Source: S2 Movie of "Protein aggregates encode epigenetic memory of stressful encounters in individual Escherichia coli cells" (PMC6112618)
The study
The authors use fluorescent reporters and single-cell time-lapse microscopy to ask when protein aggregates form in Escherichia coli, what happens to them afterwards, and whether they matter for growth and for later stress.

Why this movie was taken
It follows one E. coli MG1655 ibpA-msfgfp cell after a sublethal heat shock (47 °C, 15 min, given in liquid culture before mounting). IbpA is a small heat shock protein that binds misfolded and aggregated proteins; here the chromosomal copy is fused to monomeric superfolder GFP, so fluorescence reports IbpA level and location, and bright foci are read as protein aggregates. Cells are on an agarose pad at 37 °C, 60× objective. Top: phase contrast. Bottom: GFP fluorescence in greyscale, with computed cell outlines in green (the caption says left and right, but the file is stacked). The clock gives time after heat shock, apparently h:min, 00:10 to 02:30; frames about 4 min apart if evenly spaced (inferred). Scale bar 2 µm.

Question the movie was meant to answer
After the heat shock, what happens to the cell and to its IbpA-msfGFP signal over time, and how is the signal distributed among any descendants?

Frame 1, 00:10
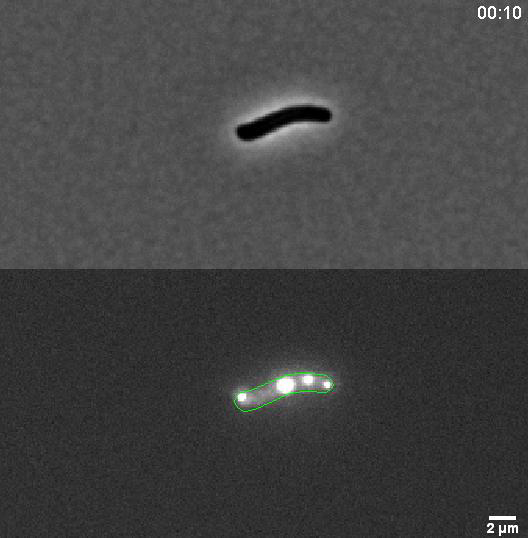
This single E. coli cell is in the first minutes of recovery from proteotoxic stress, with part of its proteome apparently still aggregated. At 47 °C, thermolabile proteins unfold and stick together through exposed hydrophobic surfaces. From other work, σ32 then raises chaperone levels, and IbpA with its partner IbpB coats the misfolded protein, keeping it accessible to DnaK and ClpB, which can pull polypeptides out and refold them. IbpA-msfGFP therefore marks where the aggregates lie, not the proteins inside them.

Here IbpA is concentrated in four foci: one at each pole, a dominant one near midcell, and a smaller one between that and the nearer pole. A fainter signal fills the cytoplasm, probably unbound IbpA or assemblies too small to resolve. This pattern fits nucleoid occlusion, known from other studies, in which the compact chromosome excludes large aggregates into poles and the gaps between nucleoids; DNA is not labelled here, so that is inference. The cell is about 7 µm long, phase-dark and intact, with no clear constriction, so it has not lysed, and it may already hold segregated chromosomes.

The experiment now asks whether it resumes growth, whether the aggregates dissolve or persist, and, if it divides, which descendants inherit them.

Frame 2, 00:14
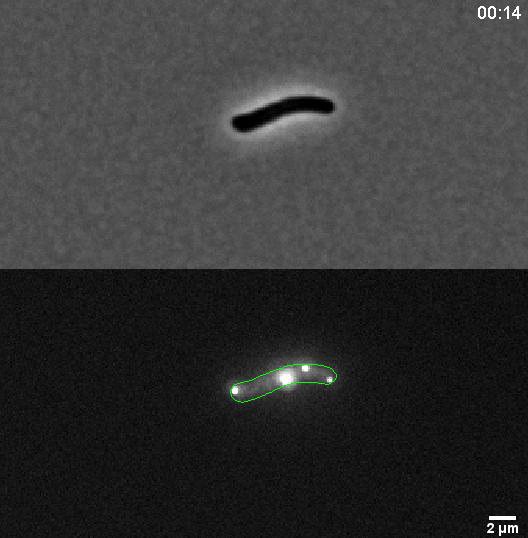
The cell has resumed growth while still carrying its aggregates. It has lengthened from about 7.1 to 7.7 µm in 4 minutes, roughly 8%, without obvious widening or constriction. If sustained, that implies a doubling time near 35 to 40 minutes, though one interval gives only a rough rate. Elongation probably reflects new peptidoglycan inserted along the side walls, supported by working metabolism and protein synthesis, so clearing these visible aggregates is not a prerequisite for growth.

IbpA still marks all four foci, with the midcell one dominant. The two polar foci have moved farther apart as the cell lengthened, as expected if they stay confined to the poles. The smaller interior focus now lies nearer the cell edge, perhaps through local diffusion in the space beside the nucleoid. The signal looks dimmer, but the background outside the cell darkened too, so this is not good evidence that DnaK and ClpB are dissolving aggregates.

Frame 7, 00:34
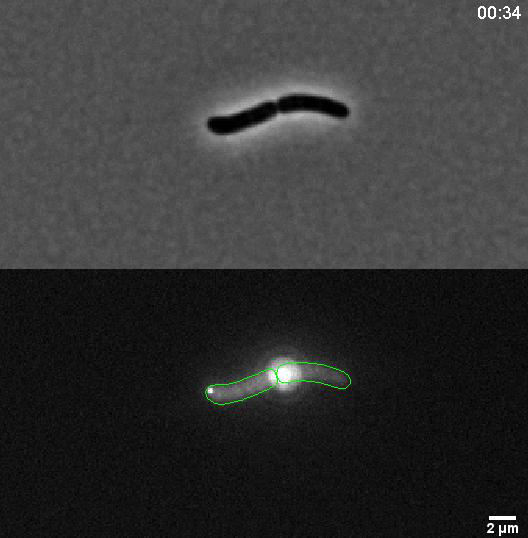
The cell completes its elongation and divides, passing its aggregates unequally to two daughters. A constriction near midcell appears by 00:18 and deepens by 00:22, and the outlines separate by 00:26, although phase contrast cannot date cytoplasmic closure. FtsZ-guided septal wall synthesis is the likely driver. Combined length rises by almost 40% in 20 minutes, revising the doubling time to about 40 to 45 minutes.

The septum forms beside the dominant aggregate, so one daughter keeps nearly all of it at its new pole. Its sister inherits the small old-pole focus, which persists but shrinks; the glow at the sister's new pole is probably spillover from the large focus. The small interior focus drew close to the large one by 00:22, then was no longer distinct, suggesting coalescence. That daughter's old-pole focus vanished between 00:18 and 00:22, through disaggregation or by escaping and merging. The large focus brightens despite a darker background, probably from fusion and added IbpA, so its brightness need not mean more misfolded protein.

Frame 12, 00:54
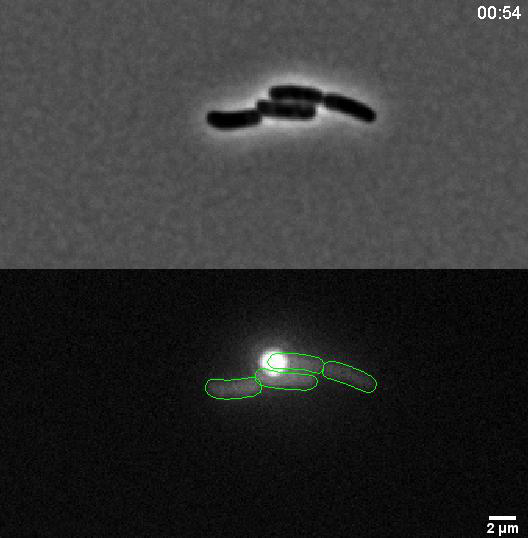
Both daughters divide again, and only one of the four granddaughters now carries a visible aggregate. Constriction shows by 00:42 in the daughter without the large aggregate and by 00:46 in its sister; the outlines split into four by 00:50. Both lineages lengthen by about 50% in 20 minutes, a doubling time near 35 minutes. Growth has therefore sped up during recovery, with no obvious cost so far to the aggregate-bearing lineage.

The small old-pole focus persists to 00:38 and is gone by 00:42, leaving no focus elsewhere in that lineage, so disaggregation by DnaK and ClpB is likely, though loss of IbpA or of focus is possible. The large aggregate stays at its pole, now the old pole of one granddaughter, probably because the nucleoid blocks its return. The unsaturated glare around it is still growing, which suggests that it continues to gather IbpA.

As the inner cells elongate and slide alongside each other, the neighbour's pole moves away from the large focus and shows none, confirming that its earlier glow was spillover. Diffuse IbpA remains in all four cells.

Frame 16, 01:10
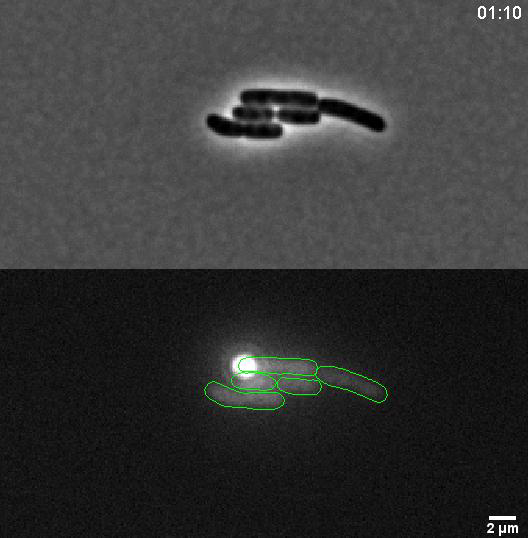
The microcolony keeps growing, and one aggregate-free granddaughter, the inner cell beside the aggregate carrier, has divided, giving five cells with IbpA still concentrated in a single focus. That cell pinches by 01:02 and its outlines part by 01:06; the outer cell from the same lineage is constricting by 01:10. Total length rises about 40% in 16 minutes, a doubling time of 30 to 35 minutes.

The inner cell split only about 16 minutes after its own birth, faster than mass doubles, leaving daughters near 3.3 µm rather than over 4 µm. Probably this lineage is working off extra length, perhaps from division delayed by the shock.

The carrier reaches about 5.8 µm with no clear constriction, but neither has its aggregate-free sister, which elongated no faster. All four cells were born within about one frame of each other, so the lag follows lineage rather than birth time or carrying the aggregate now; an effect passed to both sisters by their aggregate-bearing mother remains possible. The aggregate stays at the old pole; glow on adjacent cells is spillover. In the sister farthest from that glow, diffuse IbpA above background does not rise and probably falls slightly, so renewed induction is not evident.

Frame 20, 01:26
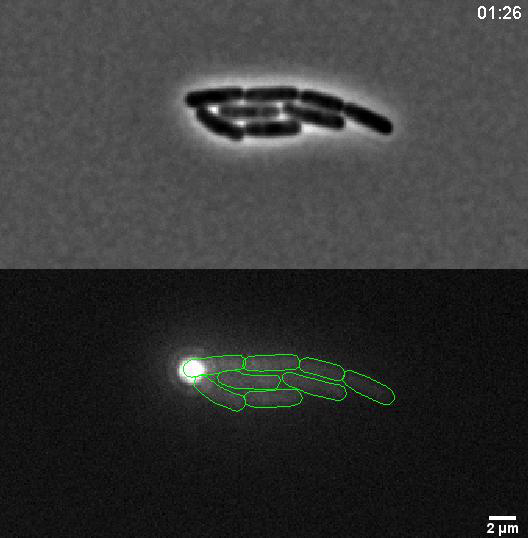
The microcolony completes the third round of division, and the large aggregate passes whole to one cell of eight. The outer aggregate-free cell finishes dividing by 01:14. The carrier and its aggregate-free sister then split together between 01:18 and 01:22, so the delay is shared by both sisters and is not peculiar to the cell holding the aggregate; an effect inherited from their mother is not excluded. Total length rises about 40 to 45% in 16 minutes, a doubling time near 30 minutes, and the carrier's progeny elongate at least as much as its sister's.

IbpA still marks the aggregate at the same old pole. Because the carrier divides near midcell, the old-pole daughter inherits the focus and its new-pole sister shows none. Each division can therefore purify one descendant without any disaggregation. The nucleoid probably still holds the aggregate there. Its persistence suggests that DnaK and ClpB clear it slowly, although saturation hides partial shrinkage of the core.

Diffuse IbpA falls by roughly a fifth in the cells farthest from the focus while the background hardly changes, consistent with dilution by growth as the heat-shock response subsides.

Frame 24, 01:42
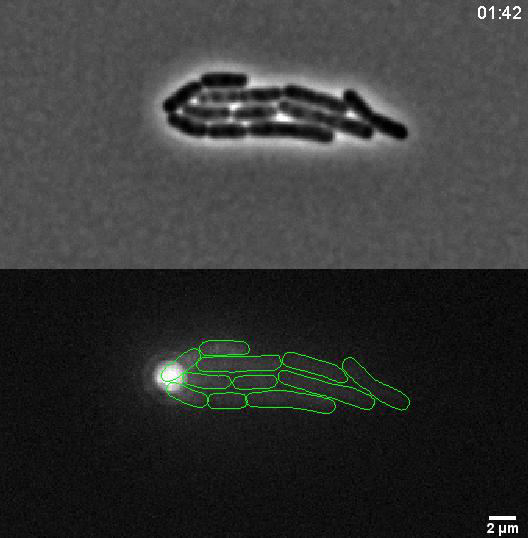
The fourth round of divisions begins, taking eight cells to eleven, and the aggregate again passes to a single descendant. An inner aggregate-free cell divides by 01:38. The carrier is constricting then, and its outline splits by 01:42, as does that of a neighbouring aggregate-free cell. The carrier divides about 20 minutes after its own birth, while its sister is still one cell at about 6 µm. Both elongate about 50% in 16 minutes, so the aggregate causes no visible delay; the carrier's earlier division probably reflects its slightly greater length.

IbpA still marks the carrier's old pole, and the new-pole daughter has no comparable focus. That daughter does hold almost twice the diffuse signal of a cell equally far from the focus, so it probably inherits soluble IbpA from the carrier's cytoplasm. The focus looks dimmer but also blurrier from 01:38, while its wider glare is unchanged, so defocus explains this better than disaggregation.

Growth also buckles the cell files: the carrier's new-pole end swings outward as its sister slides beneath, and the far tip cell folds at its own midcell constriction, one half swinging away from the files.

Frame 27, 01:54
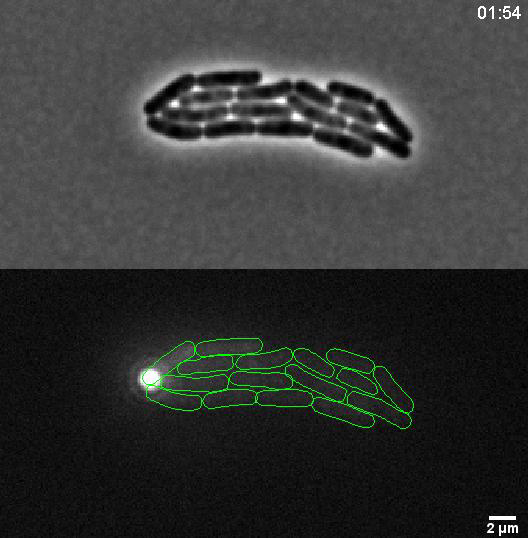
The microcolony completes its fourth round of division, taking eleven cells to sixteen, while the large aggregate stays in one cell at its old pole. The carrier's aggregate-free sister and two cells at the far end split by 01:46, and the last two undivided cells follow by 01:50. The sister therefore divided only about 4 minutes after the carrier. Total length rises by about a third in 12 minutes, a doubling time still near 30 minutes, and the carrier elongates about as much as its new-pole sister, so it still shows no obvious growth cost.

IbpA again forms a compact, saturated focus, supporting defocus over disaggregation for the dimming at 01:42. No comparable focus appears in the other fifteen cells. Diffuse IbpA keeps falling in most of them, but the carrier's new-pole sister stays well above a cell equally far from the focus, so glare alone cannot explain it; soluble IbpA inherited at the last division probably does. One old pole has thus kept the aggregate through successive divisions.

The protruding far-end pair folds against its neighbours between 01:46 and 01:50, probably because elongation compresses the files and adhesion or surrounding agarose favours side-by-side packing.

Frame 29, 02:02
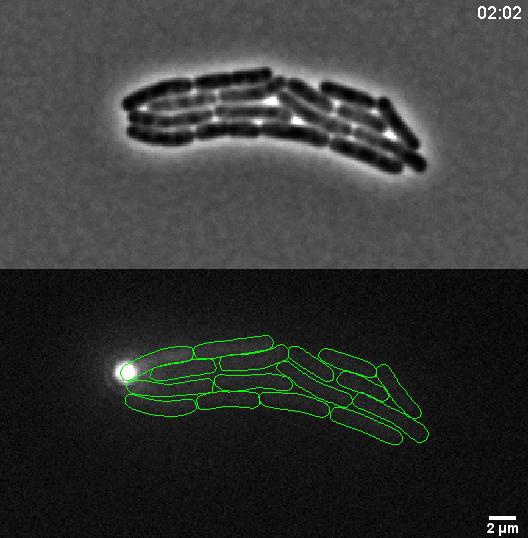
The microcolony is between division rounds: all sixteen cells elongate and none separates. Most lengthen by about 20% in 8 minutes, a doubling time still near 30 minutes. The carrier goes from about 4.9 to 5.8 µm, much like its new-pole sister, so its aggregate still imposes no obvious growth cost. The sister shows a faint midcell band in phase by 02:02, possibly an early septum, while the carrier has no clear constriction.

IbpA still marks one compact, saturated focus at the carrier's old pole, with no comparable focus elsewhere. The focus moves outward with that pole as the colony lengthens at both ends, so the growing cells carry the aggregate rather than it travelling within the cytoplasm.

The carrier, angled across the end of the files at 01:54, swings closer to parallel with its neighbours as they elongate. The colony also bows more, and gaps widen where its two halves meet, probably because growing files push against each other and buckle.

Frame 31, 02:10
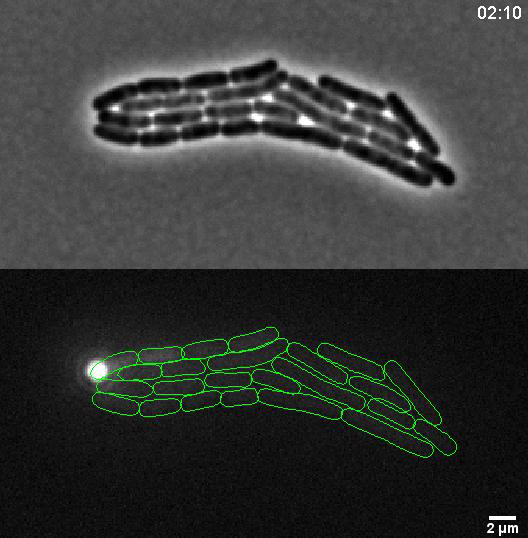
The fifth round of divisions begins, taking sixteen cells to twenty-four, and the aggregate again passes whole to one descendant. The carrier's sister, which showed an early septal band at 02:02, splits by 02:06 with two other cells at the carrier's end. The carrier and four more cells follow by 02:10. It divides about 28 minutes after birth, only one frame after its sister. Both lineages lengthen by about 20 to 25% in 8 minutes, so the small lag is weak evidence of a cost from the aggregate.

IbpA still marks one saturated focus at the same old pole, carried outward as the files lengthen. The carrier's new-pole daughter has no focus, but its diffuse signal is two to three times that of cells about equally far from the focus. Spillover cannot account for that, so it probably inherits soluble IbpA from the carrier's cytoplasm. The nearer daughter of the carrier's sister is also raised, but less, as expected if each generation dilutes the inheritance.

Seven of the eight divisions fall in the carrier's half of the colony, while most far-half cells keep elongating undivided. This probably reflects staggered cell-cycle timing between lineages, as in earlier rounds.

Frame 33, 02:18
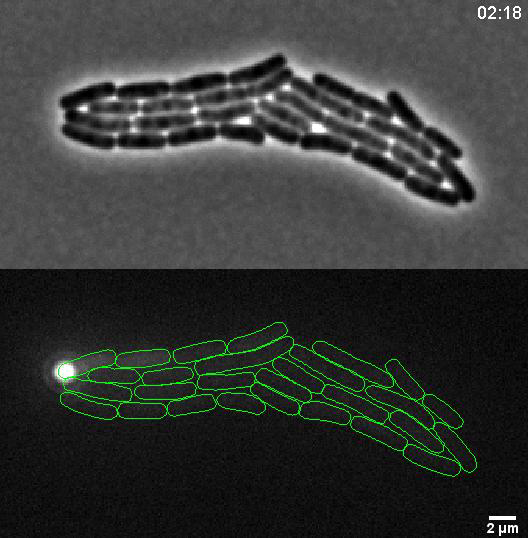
The microcolony continues its fifth round of division, going from twenty-four to twenty-eight cells, now that the lagging far-half lineages are dividing. Two outer cells there split by 02:14. A long cell near the bend and an inner far-half cell follow by 02:18, which supports staggered cell-cycle timing. Four of the sixteen parent cells remain undivided.

The carrier elongates from about 3.8 to 4.5 µm and its new-pole sister from about 3.4 to 4.1 µm, each roughly 20% in 8 minutes. The aggregate thus still imposes no visible growth cost. IbpA stays in one saturated focus at the old pole. The sister's diffuse signal falls as it grows but remains nearly three times that of a cell about equally far from the focus, which fits soluble IbpA inherited at birth and then diluted.

Between 02:14 and 02:18, cell ends at the bend slip past each other and the far-end tip cell swings sideways. Growth has probably built up compression that adhesion and friction resisted until the files buckled.

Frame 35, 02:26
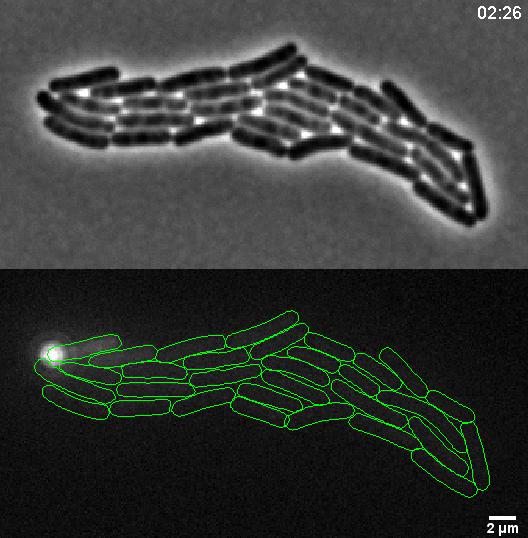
The fifth round of division is nearly complete, taking twenty-eight cells to thirty-one, and the aggregate still sits whole in one cell. Three of the four lagging parents, at the bend and in the far half, separate by 02:26. The last, an inner far-half cell, reaches nearly 8 µm as a single outline.

The carrier elongates from about 4.6 to 5.6 µm and its new-pole sister from 4.1 to 5.2 µm, so neither shows an obvious growth cost. IbpA remains at the carrier's old pole; the softer focus at 02:26 may be defocus rather than disaggregation. The carrier's cytoplasm is about three times brighter than a neighbour equally close to the focus, so it holds soluble IbpA. Its sister keeps about three times the signal of cells outside this lineage. The aggregate may supply this pool, since small heat shock proteins bind and leave such assemblies dynamically (PMC8155344), or the carrier may still be making more IbpA.

Growth still buckles the files. The carrier's new-pole end swings outward as its sister slides beneath it, and the far-end tip cell pivots across its neighbours' ends, probably under compression from elongating cells.

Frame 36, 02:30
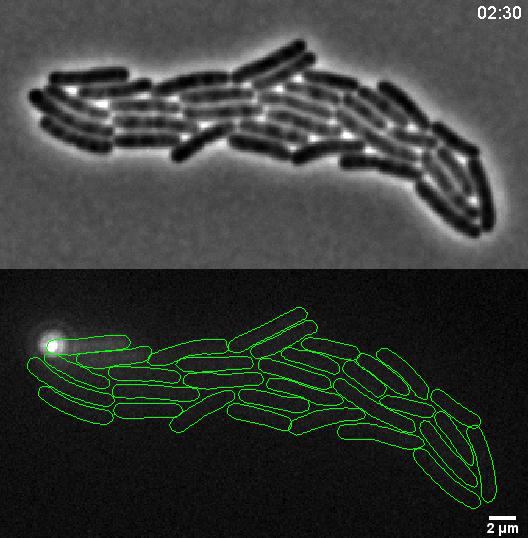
The fifth round of division is now complete: the last lagging parent, an inner far-half cell, separates into two, making thirty-two cells, with one retaining the aggregate. Five divisions have passed it whole to a single lineage, and the last four have left it at the same old pole, which fits confinement there, probably by the nucleoid. The other thirty-one cells show no comparable focus.

The carrier grows from about 5.6 to 6.1 µm and its sister from 5.2 to 5.6 µm, so the aggregate still imposes no obvious growth cost, at least in this one lineage. IbpA's saturated core looks smaller, but a broad ring surrounds it and the wider glare is no weaker than at 02:26, so this step is a focus change rather than disaggregation. The carrier's cytoplasm remains the brightest in the colony and its sister's is still more than twice that of cells outside the lineage, consistent with soluble IbpA.

As its sister slides farther beneath it, the carrier swings closer to parallel and its old pole lifts outward with the aggregate. Two cells along the opposite edge splay outward, probably because elongation keeps compressing and buckling the files.

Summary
After heat shock, misfolded proteins aggregate and IbpA coats them; from other work, DnaK and ClpB can then disaggregate them. The movie starts at 00:10 with one intact cell of about 7 µm carrying four IbpA foci, at both poles and in the interior. It elongates at once. By 00:22 one polar focus has disappeared and the small interior focus has probably merged with the dominant midcell one. Division, with outlines apart by 00:26, leaves the dominant aggregate at one daughter's new pole and a small focus at its sister's old pole. The small focus is gone by 00:42. Doubling time falls from 40 to 45 minutes to about 30 minutes. Further rounds finish by 00:50, 01:22, 01:50 and 02:30, giving 32 cells. The large aggregate's pole becomes an old pole at the second division, and every later division leaves it there, probably because the nucleoid blocks its return. Diffuse IbpA fades in most cells but stays raised in the carrier and its latest new-pole sister. Elongating files slide, bow and buckle.

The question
The heat-shocked cell recovers, grows and divides five times. Its IbpA-msfGFP signal goes from several foci to one large focus, inherited whole by a single lineage; the other 31 cells show no comparable focus. The movie answers this clearly for this cell: see 00:10, 00:26, 00:42, 00:54, 01:22, 01:42, 02:10 and 02:30. It answers only partly whether the aggregate dissolves. The core is saturated, but the unsaturated glare around it roughly doubles by about 01:00 and then falls by about half by 02:30, so the focus first gains IbpA and later loses signal, through IbpA release, slow disaggregation or bleaching. In cells far from the focus, diffuse IbpA above background falls about threefold from 01:10 to 02:30, no faster than growth would dilute it; frame-to-frame background changes make earlier levels less certain. The carrier shows no obvious growth cost, but one lineage cannot exclude a small one, and later stress is not tested.

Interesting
1. From 01:42 the carrier's new-pole daughter holds about 1.7 times, and from 02:10 two to three times, the diffuse IbpA of cells equally far from the focus, and the carrier's cytoplasm holds more still. Aggregate-bearing cells and their new-pole sisters look raised in the companion heat-shock movie too. Kin may inherit a short-lived chaperone pool. The aggregate may release IbpA, since small heat shock proteins bind and leave such assemblies dynamically, or the carrier may make more: IbpA represses its own translation (PMC8155344), and an aggregate that sequesters it could relieve that. High confidence in the difference, low in the cause. FRAP of the focus and an ibpA translational reporter would separate exchange from synthesis.

2. Small foci vanish by 00:42 while the large one persists; in the companion movie a small polar focus also fades by about 00:22 while three large ones last to the end. Disaggregation may be size-limited, or merging may protect material from it. Moderate confidence in the pattern, low in the cause, because IbpA could leave or foci could drift out of focus. Unsaturated z-stacks of many cells, a second tag on an aggregating protein and ClpB depletion would test it.

3. One aggregate-free inner cell divides about 16 minutes after birth (01:06), faster than mass doubles, and its lineage divides before the carrier and the carrier's aggregate-free sister, although all four were born within about 4 minutes. Division delayed by heat may be catching up with completed chromosome replication, or the aggregate-bearing mother may have delayed both her daughters. Moderate confidence in the timing, low in the cause. FtsZ and nucleoid markers, with unshocked controls, would test it.

